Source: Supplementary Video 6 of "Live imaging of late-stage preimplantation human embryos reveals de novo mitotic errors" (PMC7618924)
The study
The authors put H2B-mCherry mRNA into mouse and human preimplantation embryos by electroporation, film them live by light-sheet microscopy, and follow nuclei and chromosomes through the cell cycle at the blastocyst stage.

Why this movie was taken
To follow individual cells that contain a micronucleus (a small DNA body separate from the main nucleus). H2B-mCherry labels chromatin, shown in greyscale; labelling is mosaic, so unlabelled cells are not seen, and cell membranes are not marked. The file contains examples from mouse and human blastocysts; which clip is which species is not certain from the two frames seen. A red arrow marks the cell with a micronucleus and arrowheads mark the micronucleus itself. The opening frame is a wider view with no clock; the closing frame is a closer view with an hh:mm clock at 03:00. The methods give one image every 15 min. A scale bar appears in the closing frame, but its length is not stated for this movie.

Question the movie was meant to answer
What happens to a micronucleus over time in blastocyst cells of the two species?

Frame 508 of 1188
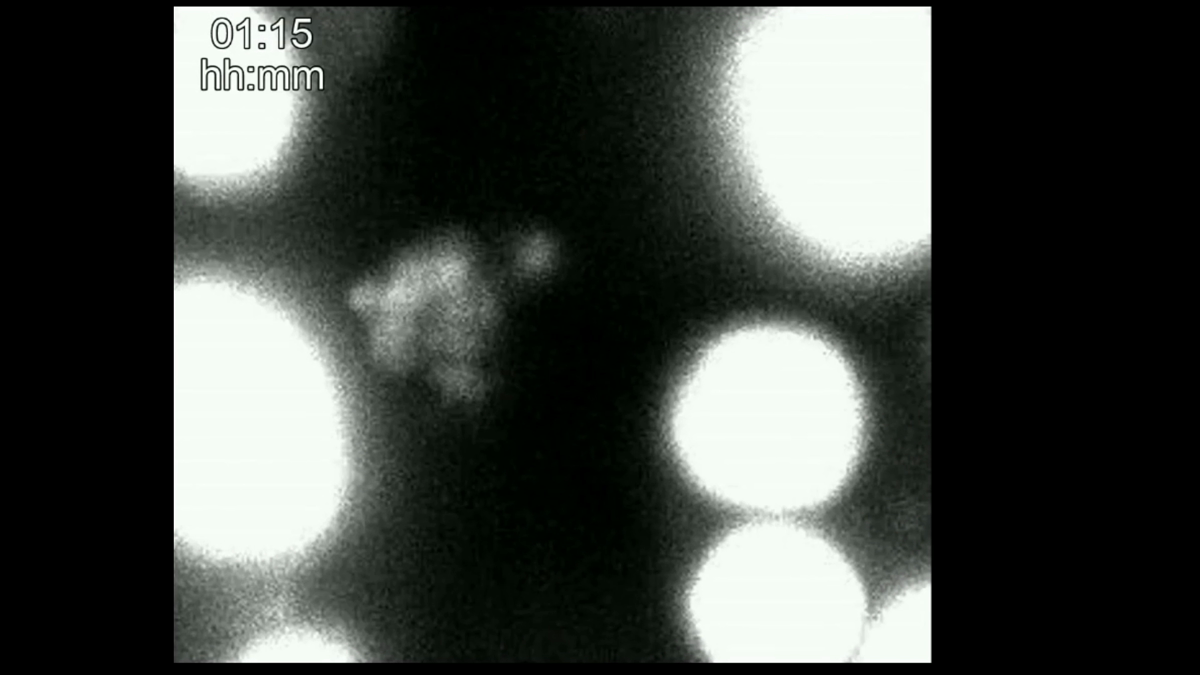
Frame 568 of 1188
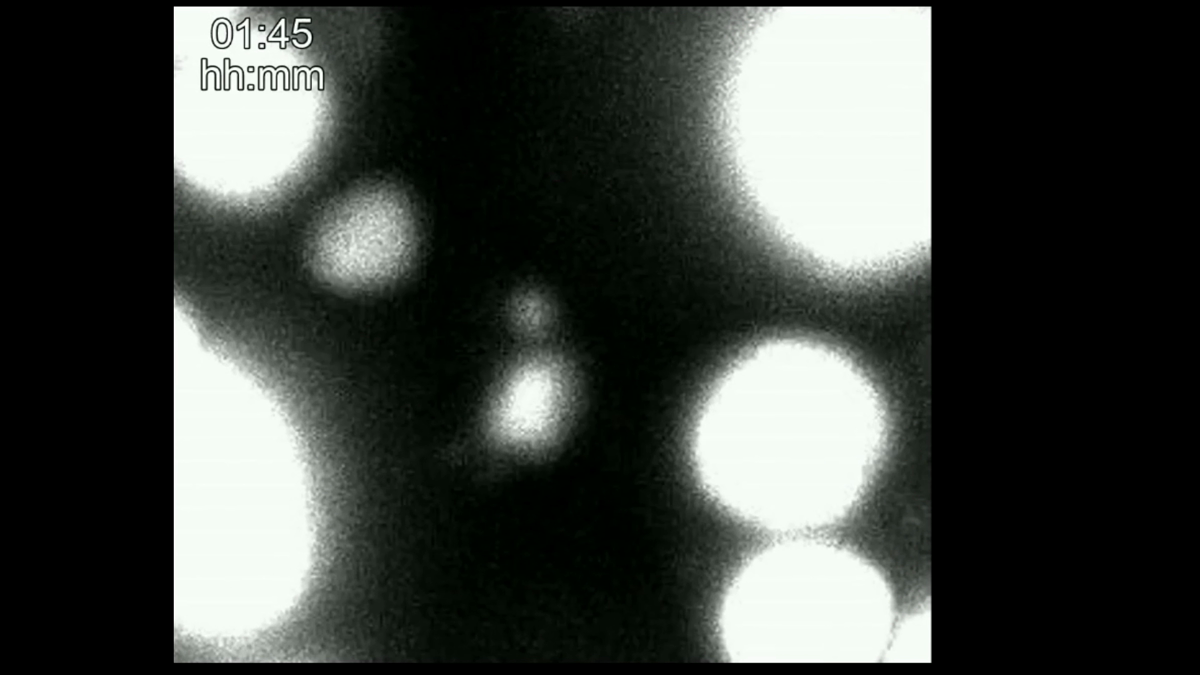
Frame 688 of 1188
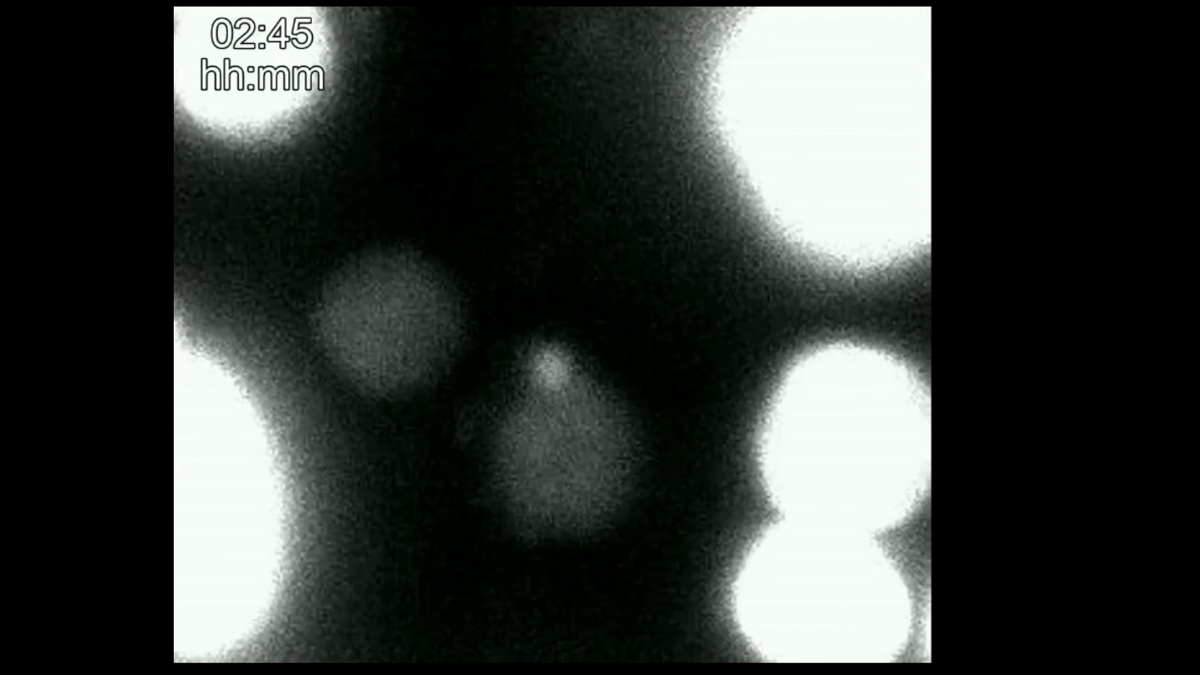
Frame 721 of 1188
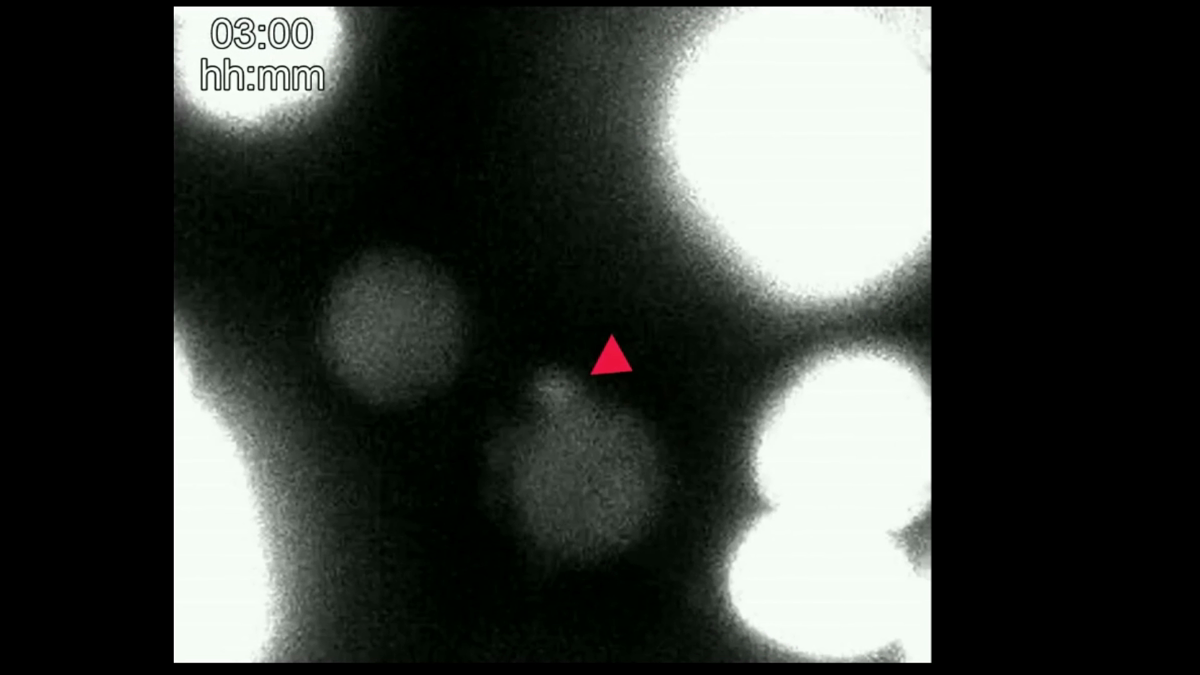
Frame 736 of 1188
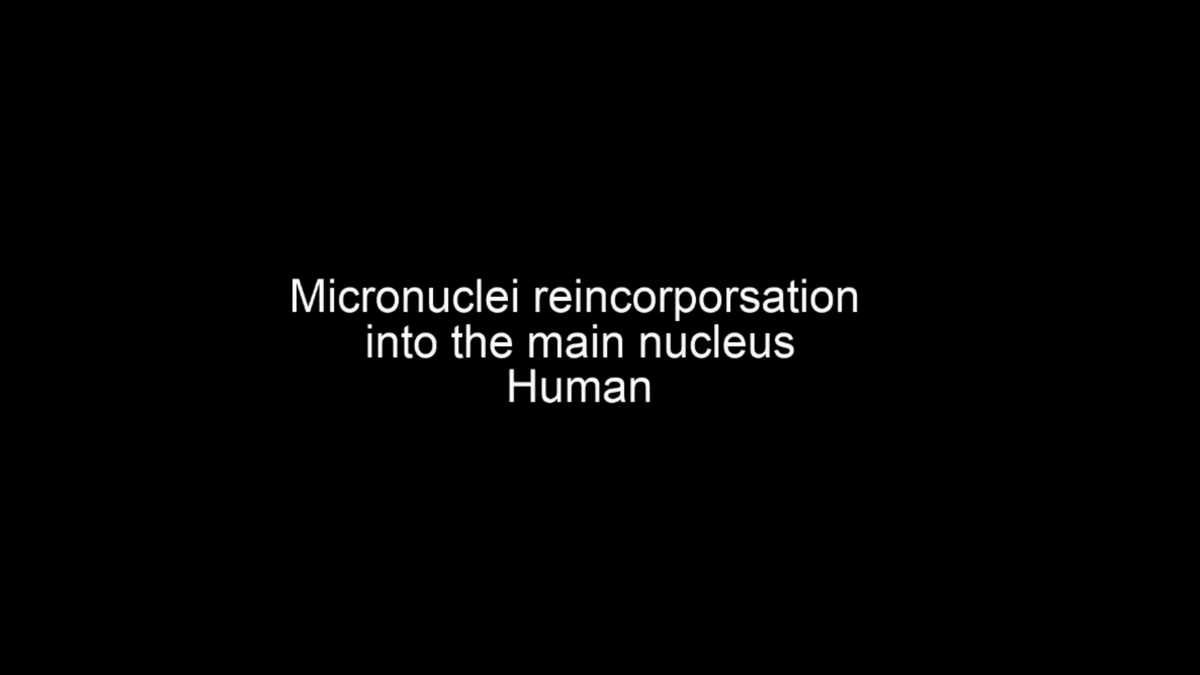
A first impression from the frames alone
The nucleus tapers toward its micronucleus before and after mitosis, suggesting a tether. Seen: at 01:00 the interphase nucleus has a corner pointing at the micronucleus. After division the inheriting daughter again tapers toward it at 02:15-02:45, while its sister stays round. The body also keeps roughly the same side of the daughter nucleus as both drift. Inference: a thin chromatin bridge, shared envelope/ER membrane or cytoskeletal link may hold the body near one nucleus, so inheritance may be less passive than the title says. Against this, a clear gap opens at 01:15 as the main chromatin condenses, and the blurred edges of two overlapping bodies can look like a taper.

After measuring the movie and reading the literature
Nucleus seems drawn toward micronucleus; tie not shown
In one human blastocyst cell the nucleus looks pulled to a point beside its micronucleus before and after division, but overlap of two blurred bodies plus ordinary unevenness of nuclear outline can account for most of it, and nothing shows that the two are tied together.

The first reader saw a nucleus come to a point at its micronucleus before mitosis and again in the inheriting daughter, and suggested a tether. The tests that would decide this, raw 3D stacks and a membrane or lamin marker, could not be run. My strictest outline test also went partly against a plain overlap account, so that comes first.

I fixed the micronucleus where it is, fitted the nucleus from the rest of its outline, and added a round body of matched brightness. In 3 of 6 images of this one cell (01:00, and frames 645 and 675) the real neck is wider than overlap predicts, by about 13-15, 13-43 and 8-20 px. In 2 of 6 (705, 725) overlap is enough. In 1 of 6 (615) the real neck is narrower than predicted. My first report was too confident: it used a favourable contact distance and mislabelled distances by 10 px.

Are the excesses special to the micronucleus side? The flanks bulge there by -3.3 to +8.3 px over five daughter images. The same measure in other directions of the daughter runs from -5.9 to +9.2 px, and around the round sister from -4.9 to +8.3. None of 5 exceeds the daughter's range. At 01:00 the bulge is 7.0 px, yet it was 7.8 px at 00:15 when the body was still apart. Nuclear outlines here are simply uneven by that amount. Three leanings in the same direction remain a hint.

A lasting chromatin tie is unlikely. The body began 155 px from the nuclear centre across a dip to 18% of nuclear signal and moved to 93 px. A valley separates it from the chromosomes through mitosis, though not down to background. Its steady side of the daughter is partly general drift, since the sister moves the same way, and partly being in the same cell.

No comparable cell was found in the one other movie opened. By eye, the mouse clip shows no taper; the second human clip shows a pointed bulge where a faint body touches the nucleus, then merging.

The source reports separate micronuclei passed to one daughter and, in the passages read, no taper. Its figures were not available; three pages of its only supplement add nothing on this. Nuclear buds joined to the nucleus are known in HeLa cells.

Seen: a pointed outline in some images of one cell. Best account: overlap plus ordinary unevenness, about 75%. Untested: any tether, and the cause of the extra width.

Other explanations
1. Real local drawing-out of the nucleus toward the micronucleus with no lasting tie, for example shared crowding or contact (about 15%). For: excess width in 3 of 6 images. Against: within the control range; gone by frames 705-725.
2. Tether: chromatin bridge, shared membrane or cytoskeletal link (about 8%). For: the same excess, and the filled neck at frame 645. Against: gap at 00:00, changing distance, valley through mitosis, and a more pinched neck than overlap predicts at frame 615. None of these excludes a thin or chromatin-free link.
3. Partial fusion (about 2%). Against: the body is distinct again at 01:15 and at 03:00.
The steady side is weak evidence: from frame 615 to 725 the sister moved (+26,+56), the daughter (+57,+83) and the micronucleus (+51,+71) px. The micronucleus did follow the daughter more closely than the sister did, which fits either a tie or simply being in the same small cell.

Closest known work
PMC7618924 (source, passages opened): same cell type and passive inheritance; no taper or tether mentioned in the passages read. Nearest for the tether idea: PMC2851613 (passages opened), HeLa H2B-GFP under replication stress, where nuclear buds and bridge-derived chromatin joined to the nucleus were seen; differs in cell type, cause and lamin staining. PMC10307639 (passages opened): CIP2A-TOPBP1 holds micronuclear fragments to each other for one-sided inheritance, not to a nucleus. PMC6505630 (passages opened): micronuclear chromosomes missegregate at the next division, sometimes with bridges. PMC7502055 (opened by word search, no match for connect, bridge, attached or distance; abstract says most persist). PMC10875028 (passages opened): cites the 2016 mouse-embryo paper on one-sided inheritance, PMC4725495, which could not be opened. Left as new: nothing established; only an untested hint in one human blastocyst cell.

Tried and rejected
Free ellipse-plus-disc fits: before mitosis the neighbour's glare stretched the ellipse and blur hit its limit; after mitosis the free ellipse can absorb a taper, so the small residual at frame 705 is not independent evidence, and frame 645 had residuals up to 0.17. Adding signals fitted better than taking the brighter in 9 of 10 images, but only trivially at 435 and 615; the reverse held at 465. Pasting onto the sister or earlier nucleus: too dependent on the chosen contact distance. Valley values at 615 and 645 in a check were not used because the search direction was ambiguous. Frame 645's ellipse is the poorest of the daughter fits (rms 3.3 px, offset 34 px), so its large excess is uncertain. Other clips, by eye only: in the mouse clip the body stays separate with no visible taper; in the second human clip a faint body against the nucleus makes a pointed bulge at 00:00 and merges into the mitotic chromosomes. Neither was measured.

